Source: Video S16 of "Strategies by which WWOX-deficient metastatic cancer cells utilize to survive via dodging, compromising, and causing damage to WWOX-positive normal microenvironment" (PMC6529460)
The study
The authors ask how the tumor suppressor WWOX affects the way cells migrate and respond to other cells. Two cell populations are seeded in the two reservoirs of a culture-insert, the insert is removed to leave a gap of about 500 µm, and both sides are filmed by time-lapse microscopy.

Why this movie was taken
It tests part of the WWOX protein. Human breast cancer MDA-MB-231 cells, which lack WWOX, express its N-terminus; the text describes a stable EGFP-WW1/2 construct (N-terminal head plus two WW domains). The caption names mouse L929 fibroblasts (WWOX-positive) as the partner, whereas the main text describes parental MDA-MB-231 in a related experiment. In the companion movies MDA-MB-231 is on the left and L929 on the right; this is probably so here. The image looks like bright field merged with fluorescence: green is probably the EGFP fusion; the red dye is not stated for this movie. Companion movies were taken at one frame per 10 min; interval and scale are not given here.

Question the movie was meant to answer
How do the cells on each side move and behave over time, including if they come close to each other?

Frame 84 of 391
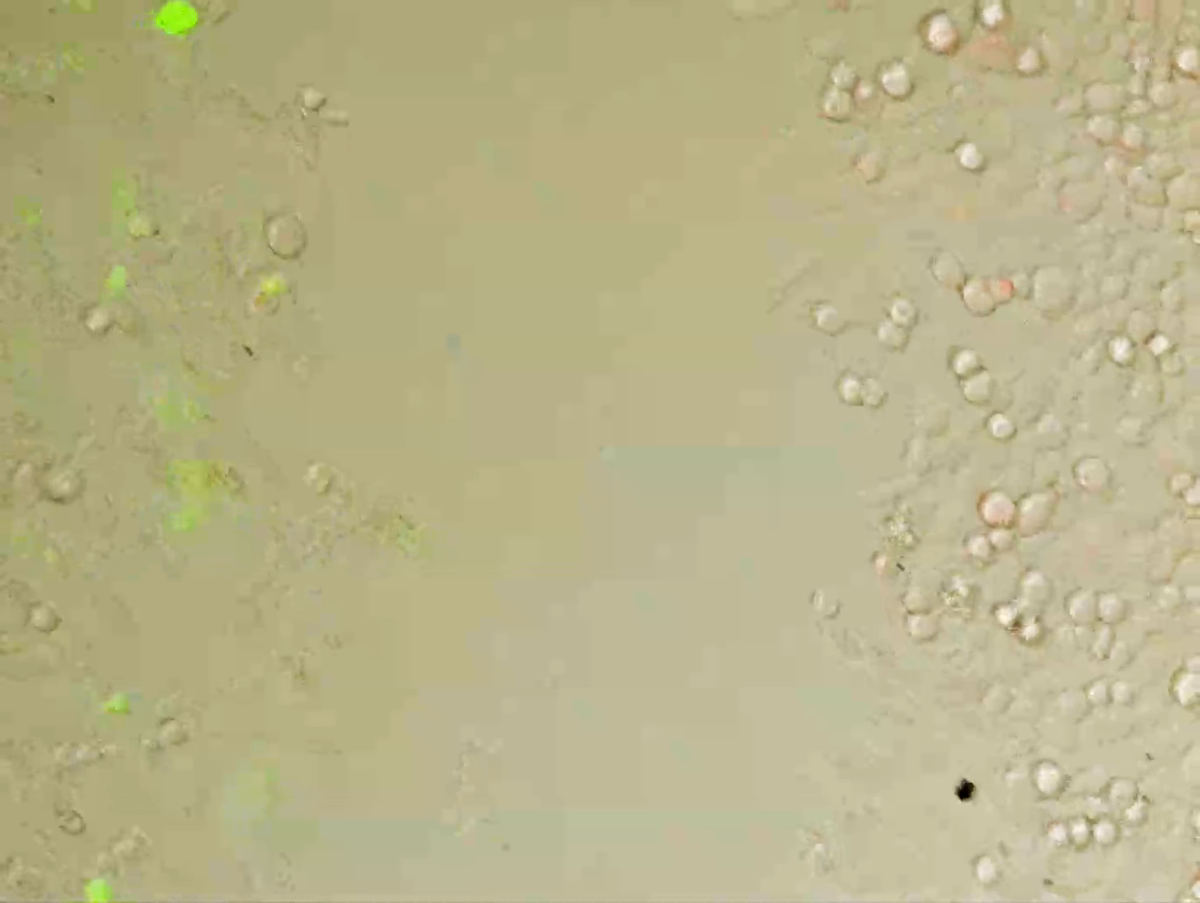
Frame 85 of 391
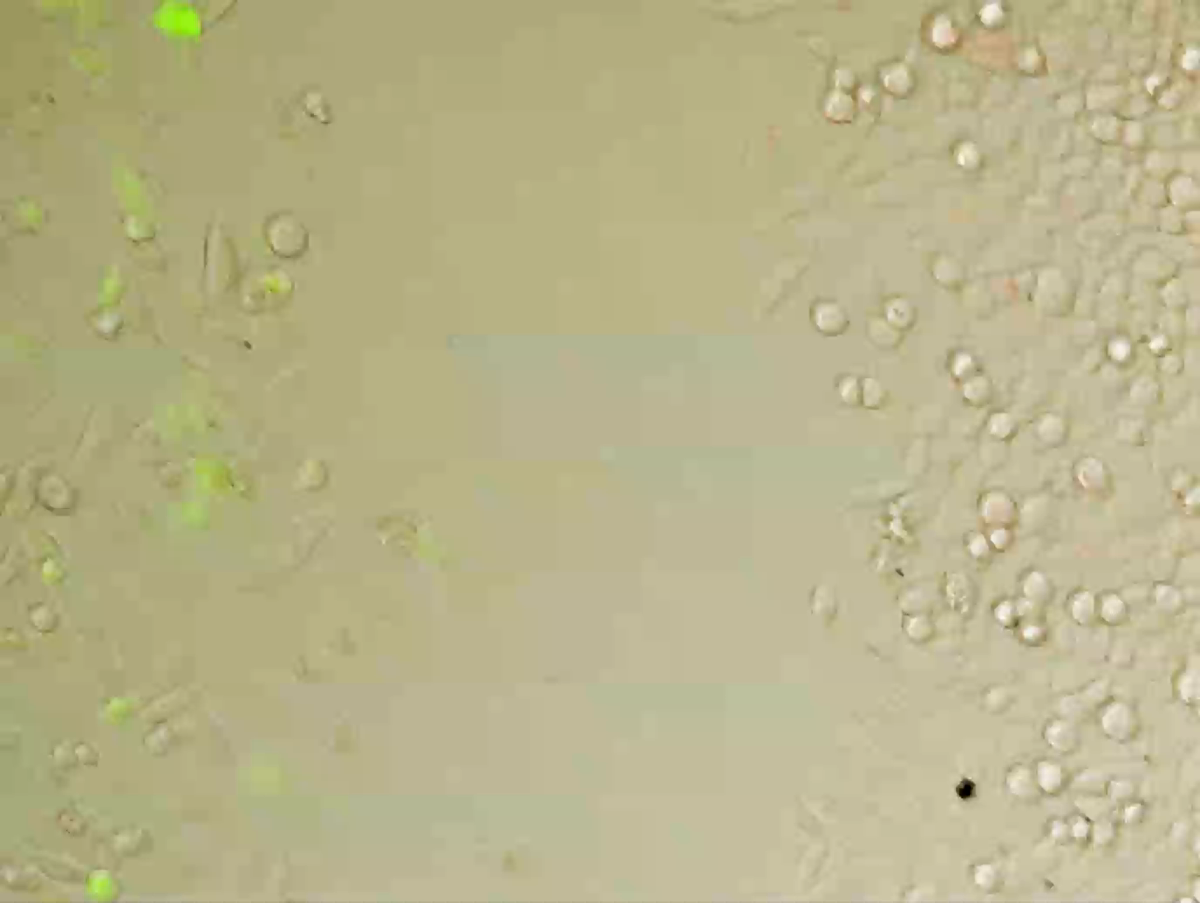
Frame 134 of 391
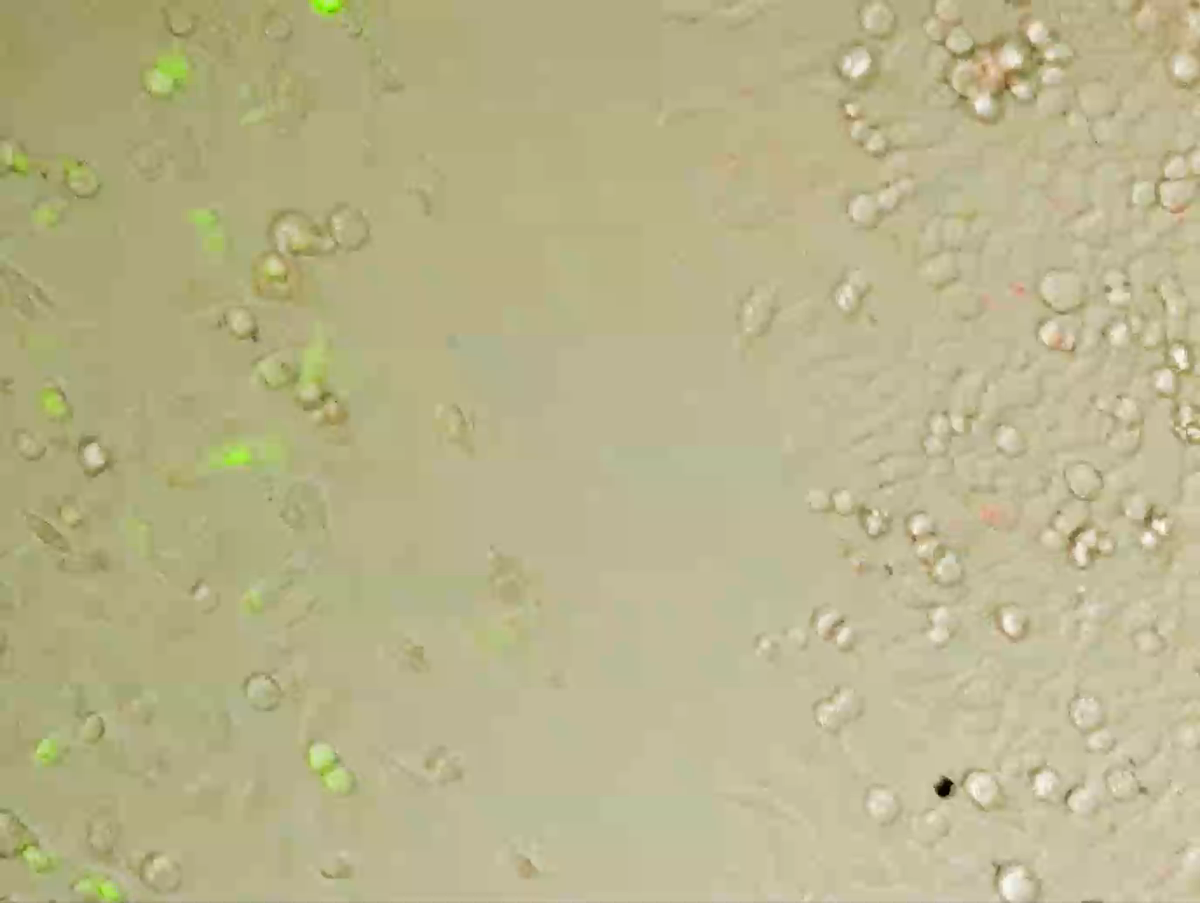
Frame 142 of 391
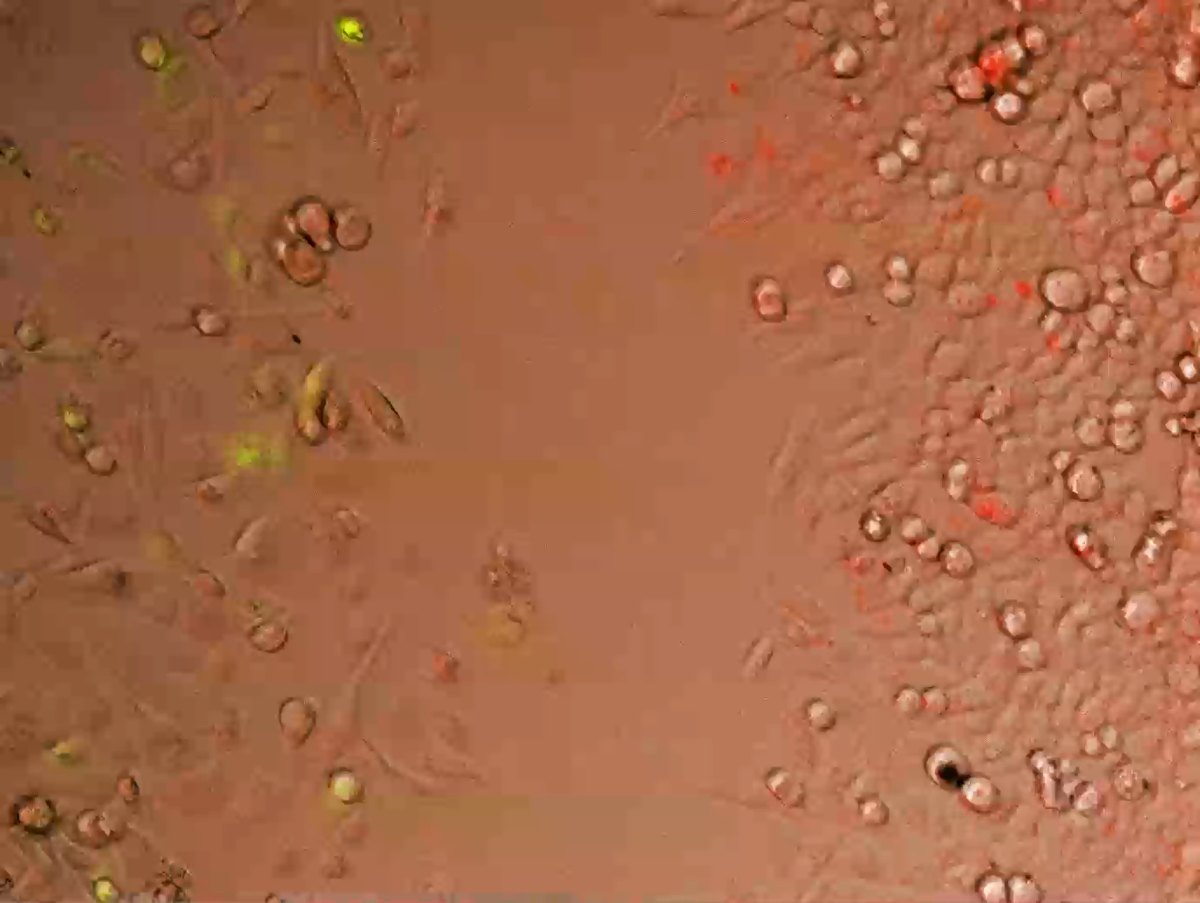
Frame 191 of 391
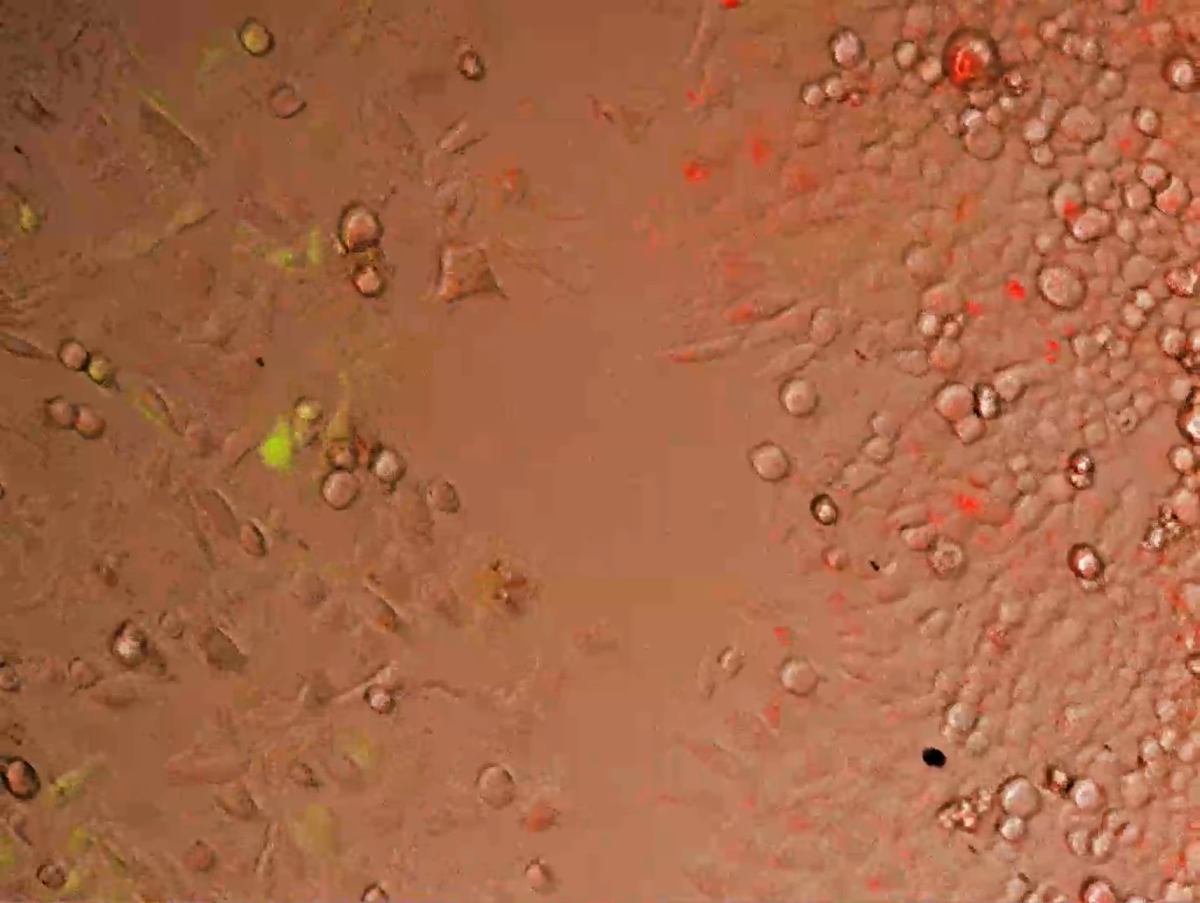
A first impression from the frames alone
A long-lived giant sphere gives way to a pair, then a four-cell group, then a dying body. Seen: a large smooth sphere sits in this cluster from about frame 84. The cluster rearranges around frames 134-145, but a large sphere is visible there again until about 235. At 240-246 two large touching spheres lie there, and at 257 a tight group of about four round bodies. By 268-274 few round bodies remain, and one dye-rich body turns ragged and granular. Established: one normal cell cycle does not fit between successive divisions about 17 frames apart if frames are 10 min. Inference: a mitotically delayed or polyploid cell may have divided in a multipolar or stepwise way and then failed (mitotic catastrophe). Neighbours joining the group could give the same picture.

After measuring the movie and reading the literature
One long-rounded cell dies; its neighbours divide
One cancer cell stays ball-shaped for about 190 frames and then collapses without being seen to divide, while the extra balls that appear beside it are best read as neighbouring cells that round up and divide.

The first reader saw a giant sphere on the cancer-cell side become a pair, a group of four and a dying body, and proposed a delayed or polyploid cell dividing abnormally. The pictures are real; the lineage joining them is not supported. There is no DNA or membrane marker and no raw data, so lineage is judged from compressed video.

A smooth round cell appears within one frame at 82 and can be followed frame by frame to 239. Two trackers agree on it. It is not giant: about 44 px across, against 42-43 px for a neighbour that later divides.

At 240 a second full-size sphere appears against it. A division should not leave a daughter of the mother's size beside another large body: summed hand-fitted volume rises 1.56-fold, whereas a real division measured the same way gives 0.73. The newcomer is mostly paler. At 249 it is the pale body that divides; the dye-rich cell stays single. The fourth member is a green cell with a dark-rimmed neighbour. By 268 the old cell is alone, round and 43 px across; it dents at 271-273, is ragged at 274 and leaves a dark-red remnant. The display scale changes exactly at 274, but the dent comes first.

The earlier 'rearrangement' is similar: two neighbours round up beside the sphere and divide at about 145-147, while it stays whole. In all, 3 of 3 neighbours seen rounding against it divide, after about 6-18 frames; the sphere shows 0 divisions in about 190 frames (about 32 h if frames are 10 min).

Against this reading: the dye-rich body shrinks to 34-37 px while crowded and recovers at 259 as one daughter vanishes. Overlap is likeliest, engulfment possible. Redness drifts to below background at 168-191, and readings at 241-244, 252 and 266 fail to separate the bodies, where my outlines were poor. The newcomer was not seen as a flat cell before 240, so its origin as a neighbour is inferred.

The legend says all cells carried Cell Tracker Red after transient transfection; a cell that does not divide would keep dye that dividing neighbours dilute (inference). Arrested mitosis, loose attachment and slow death cannot be told apart.

Four companion movies did not show the sequence, a weak test. Fig. S10d, the figure of this experiment, does not mark the cell. Long rounding followed by death is a known fate, mostly from drug-arrested cells (search openings). Interest is low.

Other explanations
1. Stepwise or multipolar division of the sphere (first reader): 0.07. For: apparent shrinkage of the dye-rich body just as the newcomer appears (d^3 85k to 59k), and regain when one daughter vanishes. Against: newcomer is full mother size (sum ratio 1.56, against 0.73 for a real division), mostly paler, and alone divides at 249.
2. Engulfment of a pale daughter at 258-259: 0.05. For: left daughter disappears as the dye-rich body gains about 22k (daughter about 30k). Against: no vacuole or internal rim seen; a faint flat outline appears beside the pair; another daughter flattens in one frame (230-231).
3. Replacement by another sphere during 142-200: 0.05. For: steps up to 17 px, redness drift. Against: continuous frames in a check.
State of the long-round cell, within the best reading, undecided: death after mitotic arrest (about 0.3: abrupt rounding, mitotic size; against: 190 frames beside 6-18 and no antimitotic drug described); loosely attached, stressed or slowly dying interphase cell (about 0.5: transient transfection and dye loading, late shape changes at 222-239; against: sudden rounding); other 0.2. No test here separates them.

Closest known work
Nearest paper opened: PMC5505699 (passages): mitosis-driven cell-in-cell formation in adherent epithelia. Same: rounded cells beside adherent neighbours. Differs: internalisation shown by confocal, which this movie does not show. Source paper PMC6529460 (passages read): reports MDA-MB-231 divisions in co-culture, not this cell. Search openings only, not opened: PMC3006339 (death or slippage in mitotic arrest; drug setting), PMC5650293 (prolonged mitotic arrest and mitotic catastrophe with a Wee1 inhibitor in breast cancer cells). Left as new: nothing general; one anecdotal long-rounded cell without a stated antimitotic drug.

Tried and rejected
Redness alone as an identity tag: rejected, it drifts between 144 and 216 and fails where outlines are displaced (266). First hand seeds at 241-244 and 252 gave near-zero redness for the dye-rich body; redone with ellipses and overlays. The first detector run was swamped by border artefacts; interior strong tracks only were kept. The same detector in S7 and S14 gives tracks that switch between objects (montage), so no duration comparison between movies is claimed. Not done: division rate away from the sphere; proof of a flat cell under the site of the 240 newcomer.

